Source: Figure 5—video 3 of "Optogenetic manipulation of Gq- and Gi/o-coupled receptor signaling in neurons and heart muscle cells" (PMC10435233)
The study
The authors express light-sensitive animal rhodopsins that couple to G proteins in zebrafish larvae, in hindbrain neurons or heart muscle cells, and test what light does to the cells' function.

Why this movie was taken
It is a higher-magnification view of the heart area of a larva (4 days old in these experiments, embedded in agarose) expressing lamprey parapinopsin (LamPP), a Gi/o-coupled rhodopsin, in cardiomyocytes. Its dark state absorbs maximally near 360 nm and its light-converted form near 500 nm. Single grey-level panel; no fluorescent reporter is described for this movie, so motion is the readout. Two stimuli are given: 405 nm light for 1 s (marked by a purple circle) and 470–495 nm light for about 2.5 s (blue square). The printed clock runs from about -2.1 s to 12.0 s; zero is probably the start of the 405 nm light, but this is not stated. No scale bar; chambers are not labelled.

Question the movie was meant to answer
Does the heart's beating change during or after each light stimulus, and if so, when and how?

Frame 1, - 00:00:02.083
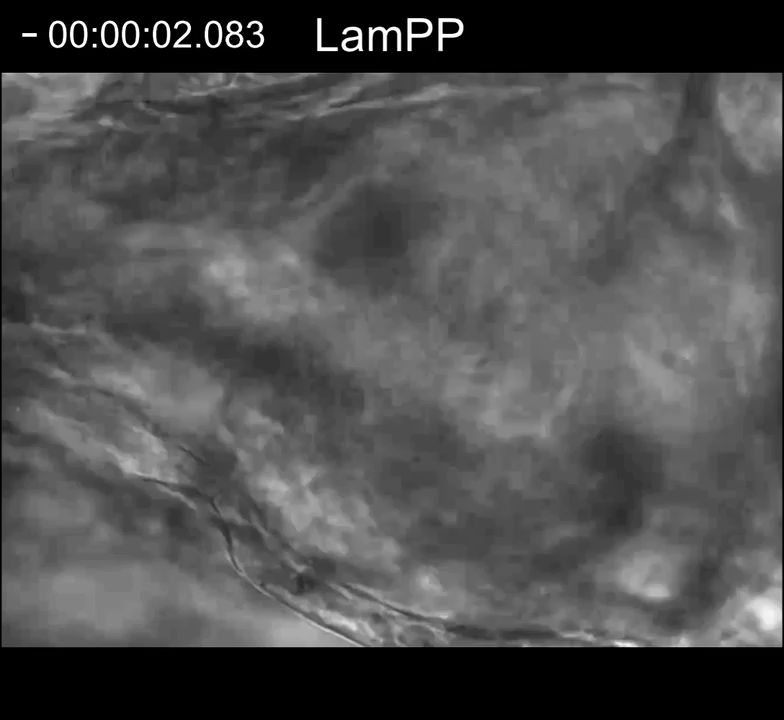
The heart of a 4-day-old larva is a two-chambered pump: blood returns through the sinus venosus into the atrium, passes a valve into the ventricle and leaves through the outflow tract. Pacemaker cardiomyocytes near the venous inflow depolarize spontaneously, and gap junctions carry each action potential through the chambers; the calcium that enters then drives contraction.

Here the cardiomyocytes carry LamPP, so light can stand in for a vagal-type input. In other work on hearts, active Gi/o releases Gβγ, which opens inward-rectifier K⁺ (GIRK) channels, while Gαi lowers cAMP; both hold back pacemaker firing. The 405 nm pulse should convert LamPP to its active form, which is stable, so any effect could outlast the light. The 470–495 nm light should then return it to the inactive form, testing whether beating can be restored on command.

No stimulus marker is shown and the clock is still negative, so this is the baseline, with LamPP presumably mostly inactive. The tissue is unlabelled: a thin, layered body wall curves beneath the mottled, soft-edged heart region, whose chambers I can't assign confidently. A single frame can't show rhythm or which phase of the beat this is; wall movement in the next frames must establish that.

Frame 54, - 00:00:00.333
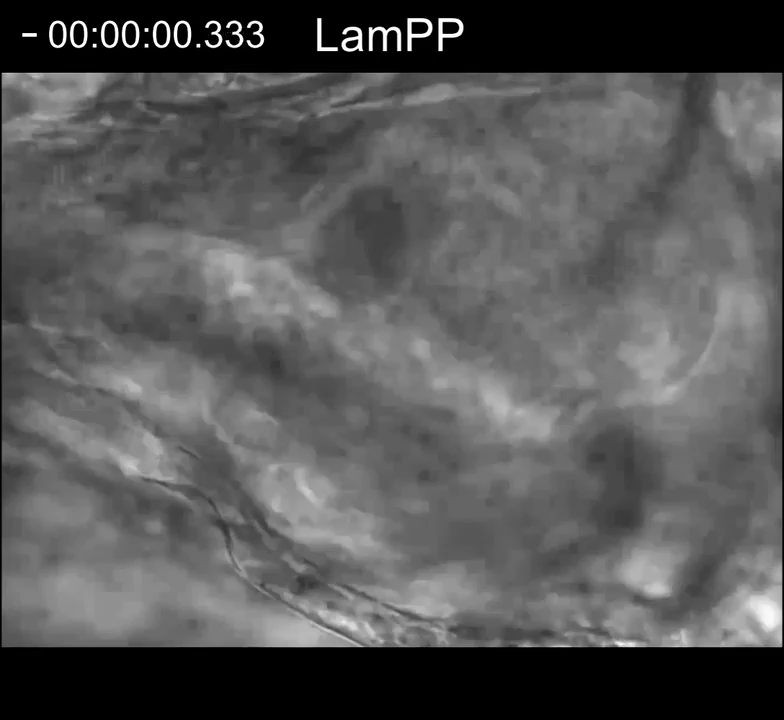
The heart is beating before any light stimulus: its wall goes back and forth between two configurations while the surrounding body wall and the dark patches, probably pigment cells, stay in place. That rules out drift of the whole larva. In one configuration a thin curved edge and a straighter pale band mark out the heart's border, as at -1.50, -1.03, -0.60 and now -0.33 s. In the other the band breaks into mottled tissue, as at -1.40, -0.90 and -0.47 s. Such reversible shape changes fit chambers that fill and empty as pacemaker firing drives repeated calcium release and reuptake in the cardiomyocytes.

The two configurations swap at every new view, about 0.12 s apart, from the start of the movie to here. One cycle therefore takes about 0.23 s, or roughly 4.2 beats per second. That is faster than the roughly 190 beats per minute reported for 5-7-day larvae (PMC11413934), but paced hearts of 4-day larvae can follow up to 4.7 per second (PMC8733579). With only two views per beat, I can't say which configuration is systole, or separate atrium from ventricle. The test is set: if LamPP activation silences the pacemaker, this alternation should stop and the wall should hold one shape.

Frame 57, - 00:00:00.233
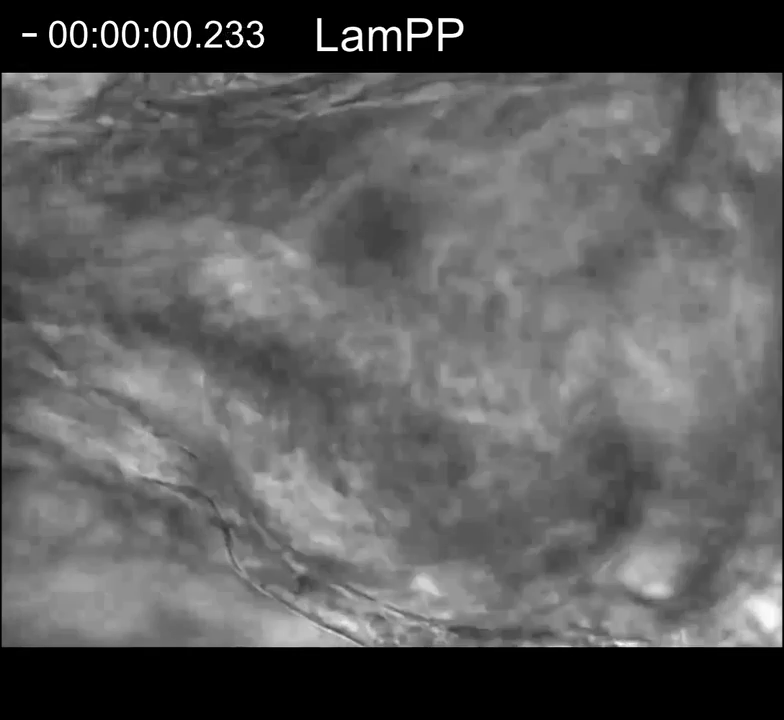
The heart moves to the other phase of its beat here, still without light. By -0.233 s the wall has rearranged: the thin curved edge is gone, the pale band has broken into mottled tissue, and the dark oblique strip beside the heart has shortened and changed course. The body wall stays put, so the heart itself moved.

A large change within 0.1 s fits cardiomyocytes acting together, as gap junctions spread one action potential across a chamber and calcium entry, in larval zebrafish largely through L-type channels, switches on the myofilaments. Rapid filling of one chamber by contraction of the other could look the same, so I can't call this systole. This is half of the roughly 0.23 s cycle already seen. The stillness just before it is a repeated video image and not a pause of the heart. Any hold that spans several new views would therefore suggest arrest.

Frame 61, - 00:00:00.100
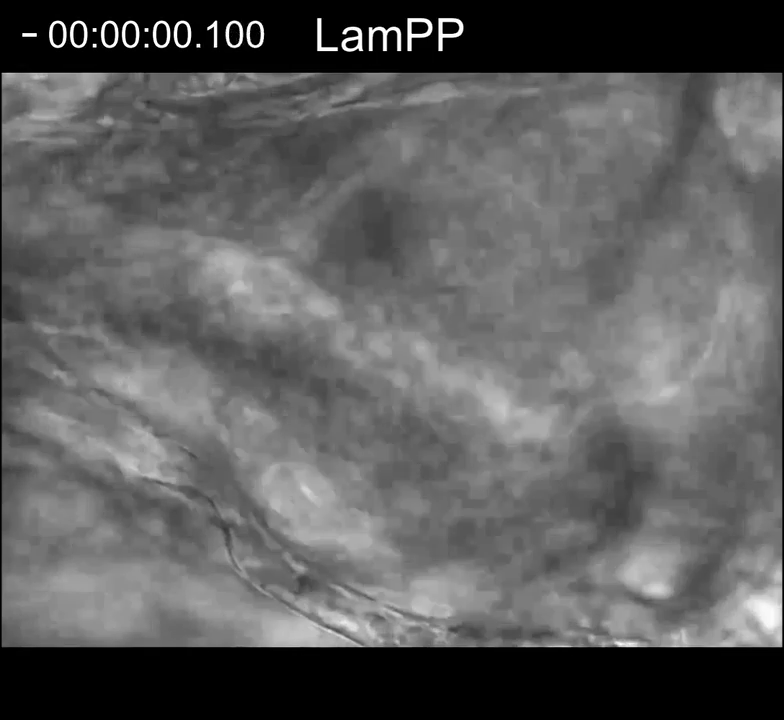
The heart swings back to its other configuration, still with no light stimulus. By -0.100 s the pale oblique band is continuous again, a thin curved edge has returned along the heart's border and the dark strip beside it is long, much as at -0.333 s, while the body wall stays put. Myocardium that leaves a shape and returns to it within about a quarter of a second has completed one beat, so pacemaker drive and conduction are intact at the same fast rhythm, about four beats per second, just before stimulation. One chamber has probably relaxed as cardiomyocytes pumped calcium back into the sarcoplasmic reticulum (SERCA) and out of the cell (Na⁺/Ca²⁺ exchange), but the opposite phase would also fit.

Beating at this rate, the heart should never show the same shape in two consecutive new views, which makes even a few tenths of a second of stillness informative once the light has been given.

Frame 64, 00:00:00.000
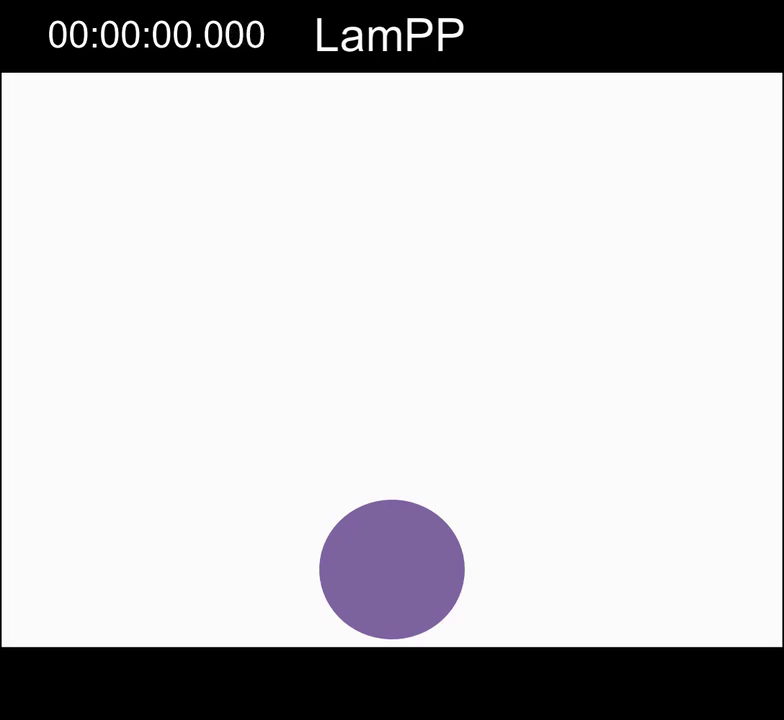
The LamPP in the cardiomyocytes now receives its activating light: the 405 nm marker appears at exactly 0.000 s, confirming that clock zero is light onset. Absorbed photons should isomerize the bound 11-cis retinal to all-trans, producing the stable active form. 405 nm is off the 360 nm peak, but should still favour this form because the active form absorbs mostly near 500 nm. Activation of Gi/o and any opening of GIRK channels by Gβγ must follow, a cascade that in other heart cells takes roughly tenths of a second to a second, so the pacemaker has probably not yet responded.

The heart was last visible at -0.033 s, in the same configuration as at -0.100 s. That hold precedes the light and fits the repeated images noted earlier, so it isn't arrest. The stimulus light probably saturates the camera, hiding the heart, so whether it slows or stops during the pulse can't be judged here.

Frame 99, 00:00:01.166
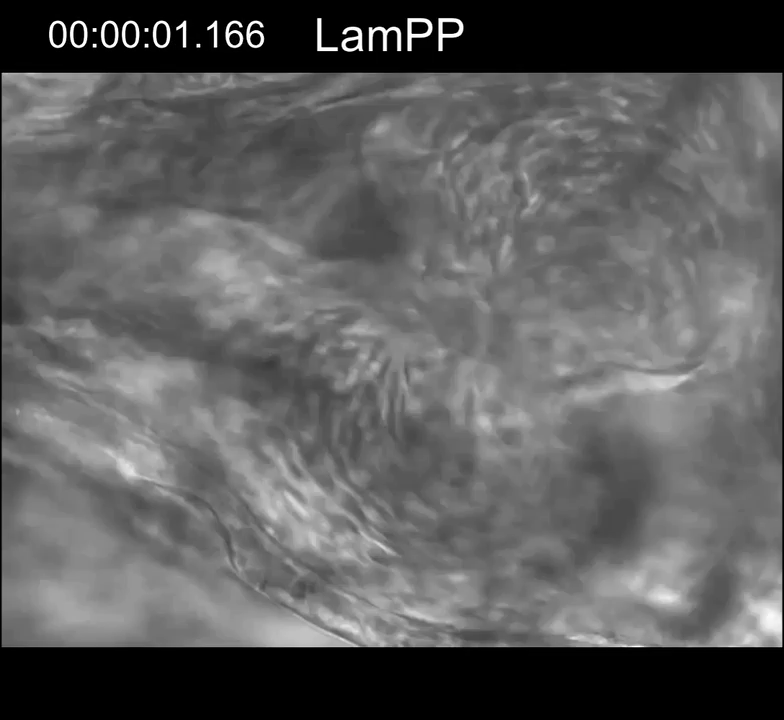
The 405 nm pulse has ended and the heart is visible again, so LamPP signalling now continues without its activating light. The marker is still on at 1.133 s and gone by 1.166 s, close to the stated 1 s pulse. LamPP is bistable: the all-trans retinal stays bound, so receptors converted by the pulse should keep activating Gi/o in the dark. By now Gβγ has probably had time to open GIRK channels, pulling pacemaker cells toward the K⁺ equilibrium potential and away from firing threshold.

The heart region now shows two rounded masses filled with fine, wavy texture, probably blood cells packed in both chambers. Neither baseline configuration looked like this, and the body wall runs along its usual course, so the change belongs to the heart. Detail is still soft and this is one view, so it can't by itself distinguish a stopped heart from one caught mid-beat, and any beats during the pulse were hidden. If K⁺ current has silenced the pacemaker, the heart should stop relaxed, in diastole, and keep this shape in every following view.

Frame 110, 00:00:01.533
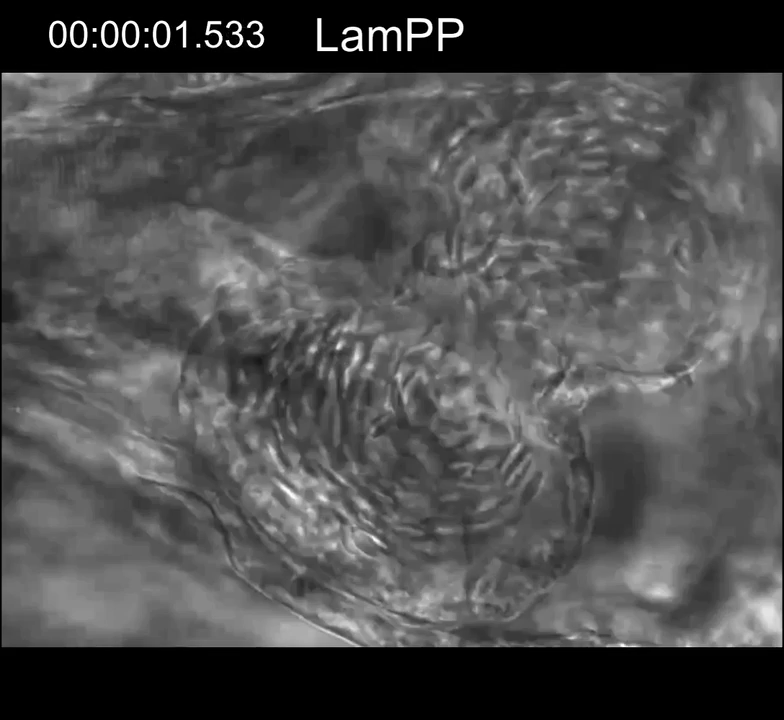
The heart has stopped, relaxed and full, after the 405 nm pulse. From 1.166 to 1.533 s four successive new views show the lower chamber with the same full, rounded outline, while the adjoining chamber also stays broad. Before the light the heart changed configuration at every view, so more than a full beat is missing. In a beating heart, atrium and ventricle fill and empty alternately, so two full chambers also argue for missing contractions in diastole. GIRK current holding pacemaker cells hyperpolarized would do this.

The fine texture inside still rearranges a little, so this is a living, still heart and not merely a repeated image. Its short, elongated elements lie in arcs within the outlines and are probably blood cells pooled in the lumen. They may still be settling or drifting in.

The outline sharpened abruptly by 1.300 s, but recovery of the video after the light could explain that, so I don't count it as a beat. The heart stopped at some point during the pulse, or had just stopped when it reappeared.

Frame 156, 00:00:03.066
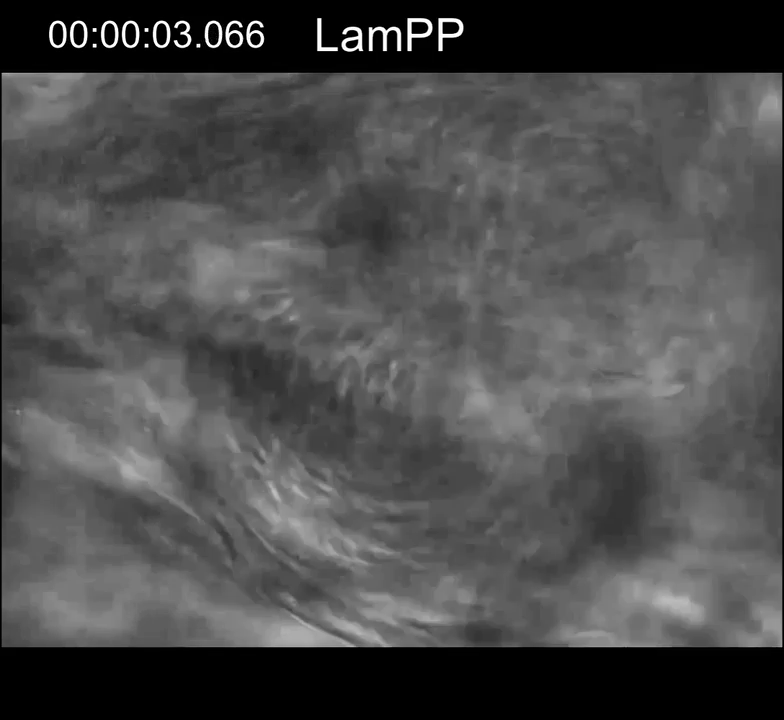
The heart is arrested in a relaxed state with no light on. From 1.533 to 2.933 s both chambers stay full and their walls hold almost exactly the same outline. With the hold from 1.300 s, that is about 1.6 s, time for some seven beats at the rate before light. LamPP's active form is stable, so it probably keeps Gi/o on, with GIRK current holding the pacemaker below threshold. The blood-cell-like elements still rearrange slowly, faster in the upper chamber and near the junction between the chambers than in the lower one. Slow settling or residual venous inflow could move them, and their gradual drift argues against a frozen video or full beats missed between views.

At 3.066 s detail has softened across the whole field, body wall included, and the lower chamber's outline is hard to follow. The arcs of blood cells still fill it, however, and the junction's bright edge is still there, so the chamber has not emptied and this is no beat. A small movement of larva or mount, or a video refresh, probably caused the blur. No blue marker is visible.

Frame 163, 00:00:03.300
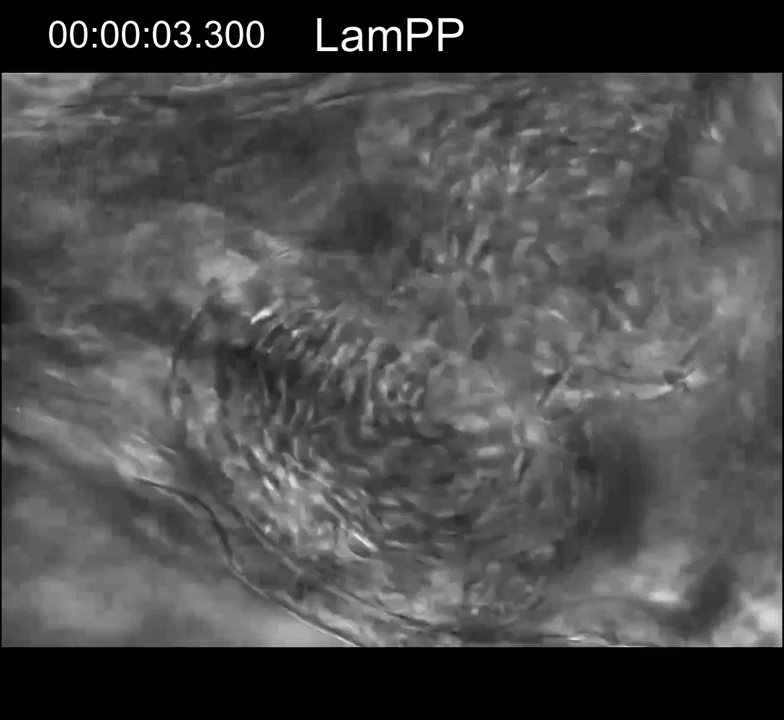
The heart is still arrested in its relaxed state. By 3.166 s detail has returned, and the lower chamber shows the same full, rounded outline, with both chambers packed with blood-cell-like elements; the walls then hold to 3.300 s. The stationary body wall sharpened in the same step, as expected if only image detail had been lost.

Near the junction between the chambers, a thin pale strand present until 3.266 s has broken up by 3.300 s, and cells in the upper chamber have rearranged more than in the lower one. Residual venous pressure, settling or a slight disturbance of the larva probably shifts these cells without a contraction. More than 2 s after the 405 nm light ended and with no blue marker, this supports stable LamPP signalling that outlasts its light, probably through continuing GIRK current, although motion alone can't identify the channel.

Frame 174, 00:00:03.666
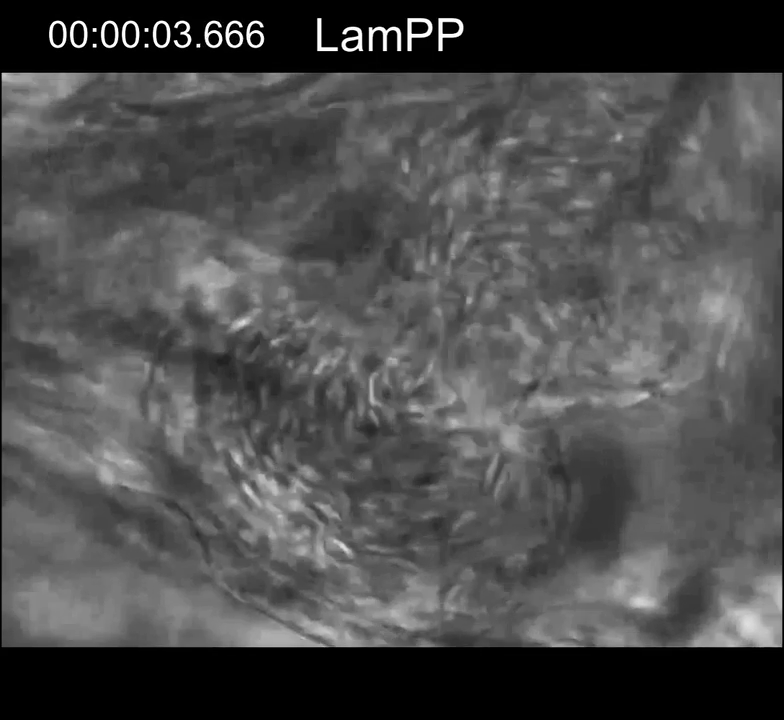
The heart stays arrested and relaxed, now almost 2.7 s after the 405 nm light ended and still with no blue marker. By 3.666 s the lower chamber is as broad as at 3.300 s and its blood-cell-like elements lie in similar arcs. The heart, body wall and nearby dark patches have all shifted together by a similar amount, a few per cent of the field's width, so the larva, its mount or the microscope moved, and this isn't a contraction.

The lower chamber's outline faded at about 3.43 to 3.50 s, but so did detail in the body wall, and both returned together at 3.53 s. The chamber's curved border beside the dark patch and the cells inside it can still be followed through that softening, so it did not empty. Cells in the upper chamber and near the junction still rearrange modestly, probably pushed by residual venous pressure or by the body's movement.

Persisting stillness fits stable, active LamPP continuing to suppress the pacemaker.

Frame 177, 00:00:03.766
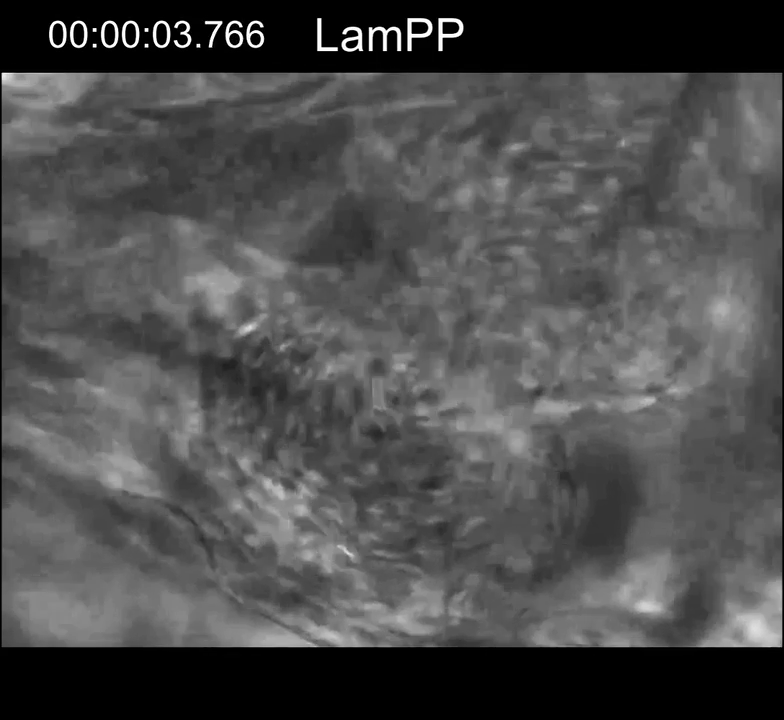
The heart remains arrested and relaxed, about 2.8 s after the 405 nm light ended and with no blue marker. Nothing moves from 3.666 to 3.700 s. By 3.766 s the lower chamber, the dark patch beside it and the body wall have all shifted slightly in the same direction. The chamber keeps its breadth and its curved border next to the dark patch, so the larva or its mount has probably drifted again, without a contraction.

The blood-cell-like elements are less distinct, and the pale strands inside the lower chamber near the junction have faded. Detail softened across the field in the same step, so I can't tell whether those cells moved.

Active LamPP is therefore probably still suppressing the pacemaker. In other work, zebrafish larvae this young get enough oxygen by diffusion through the skin to survive without circulation, so a pause of seconds should do little harm and leave the myocardium able to restart.

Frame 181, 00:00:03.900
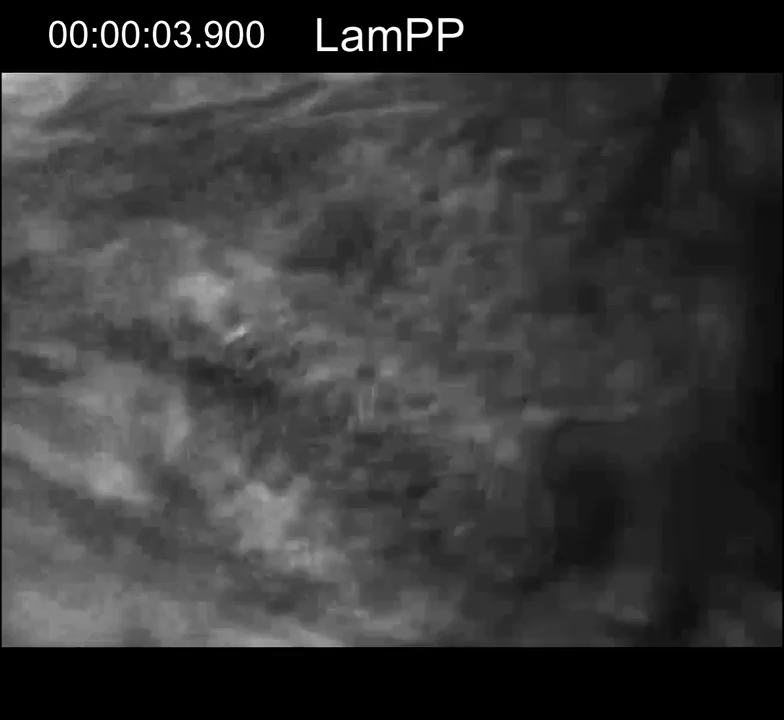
The heart probably remains arrested, 2.9 s after the 405 nm light ended, with LamPP still active because no blue marker has appeared to switch it off. Nothing moves from 3.766 to 3.800 s. By 3.900 s the pale strands near the junction between the chambers, the small bright spot on the lower chamber and the dark patch beside it have all shifted by a similar amount in the same direction. A contraction would bring the chamber's walls closer together, so this is again the whole larva or its mount moving.

One side of the view has dimmed across heart and surrounding tissue alike, so the transmitted light is probably being blocked, perhaps as the optics are changed for the next stimulus. The dimming hides the lower chamber's far border and most blood-cell-like elements, so a weak beat can't be excluded. If 470–495 nm light follows, it should return LamPP to its inactive form; GIRK channels would then close as Gαi hydrolyses its GTP and recaptures Gβγ.

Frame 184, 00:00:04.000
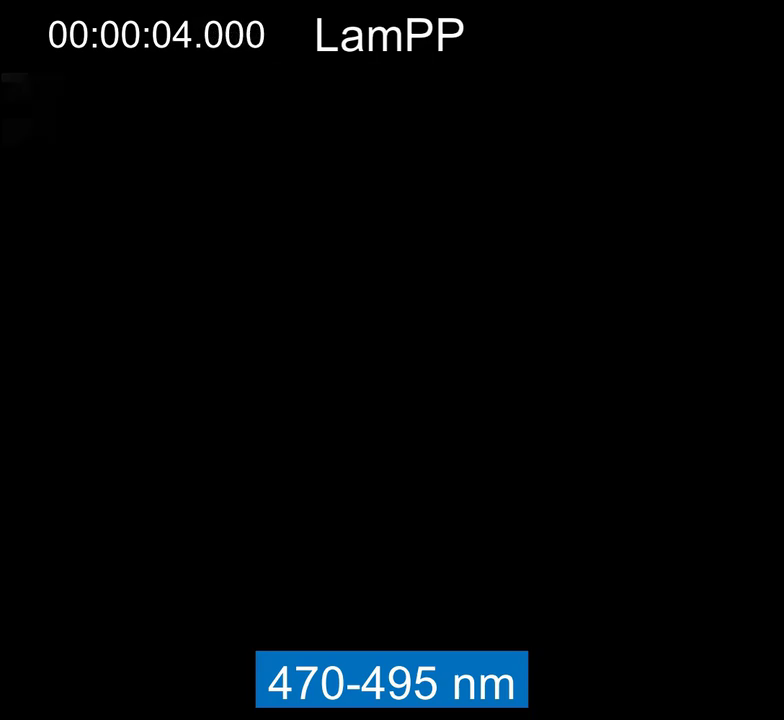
The cardiomyocytes' LamPP now receives its switch-off light: the 470–495 nm marker appears at 4.000 s, about 3 s after the 405 nm pulse ended. The active form absorbs near 500 nm and the dark state hardly at all there, so this light should return all-trans retinal to 11-cis and strongly favour inactive receptor. Receptor shut-off should be fast. Recovery of the beat must wait for Gαi to hydrolyse its GTP, helped in other cells by RGS proteins, and for GIRK channels to close so that pacemaker cells can again drift up to threshold.

The heart was last seen clearly, still full, at 3.766 s. From 3.900 to 3.966 s there is only one repeated dim view, so arrest probably lasted until the light came on but isn't shown for the final quarter second. The field is now black, which supports the blocked light path suspected earlier and hides any first returning beat. If LamPP maintained the arrest, beating should return during this light or soon after, although spontaneous recovery could look the same.

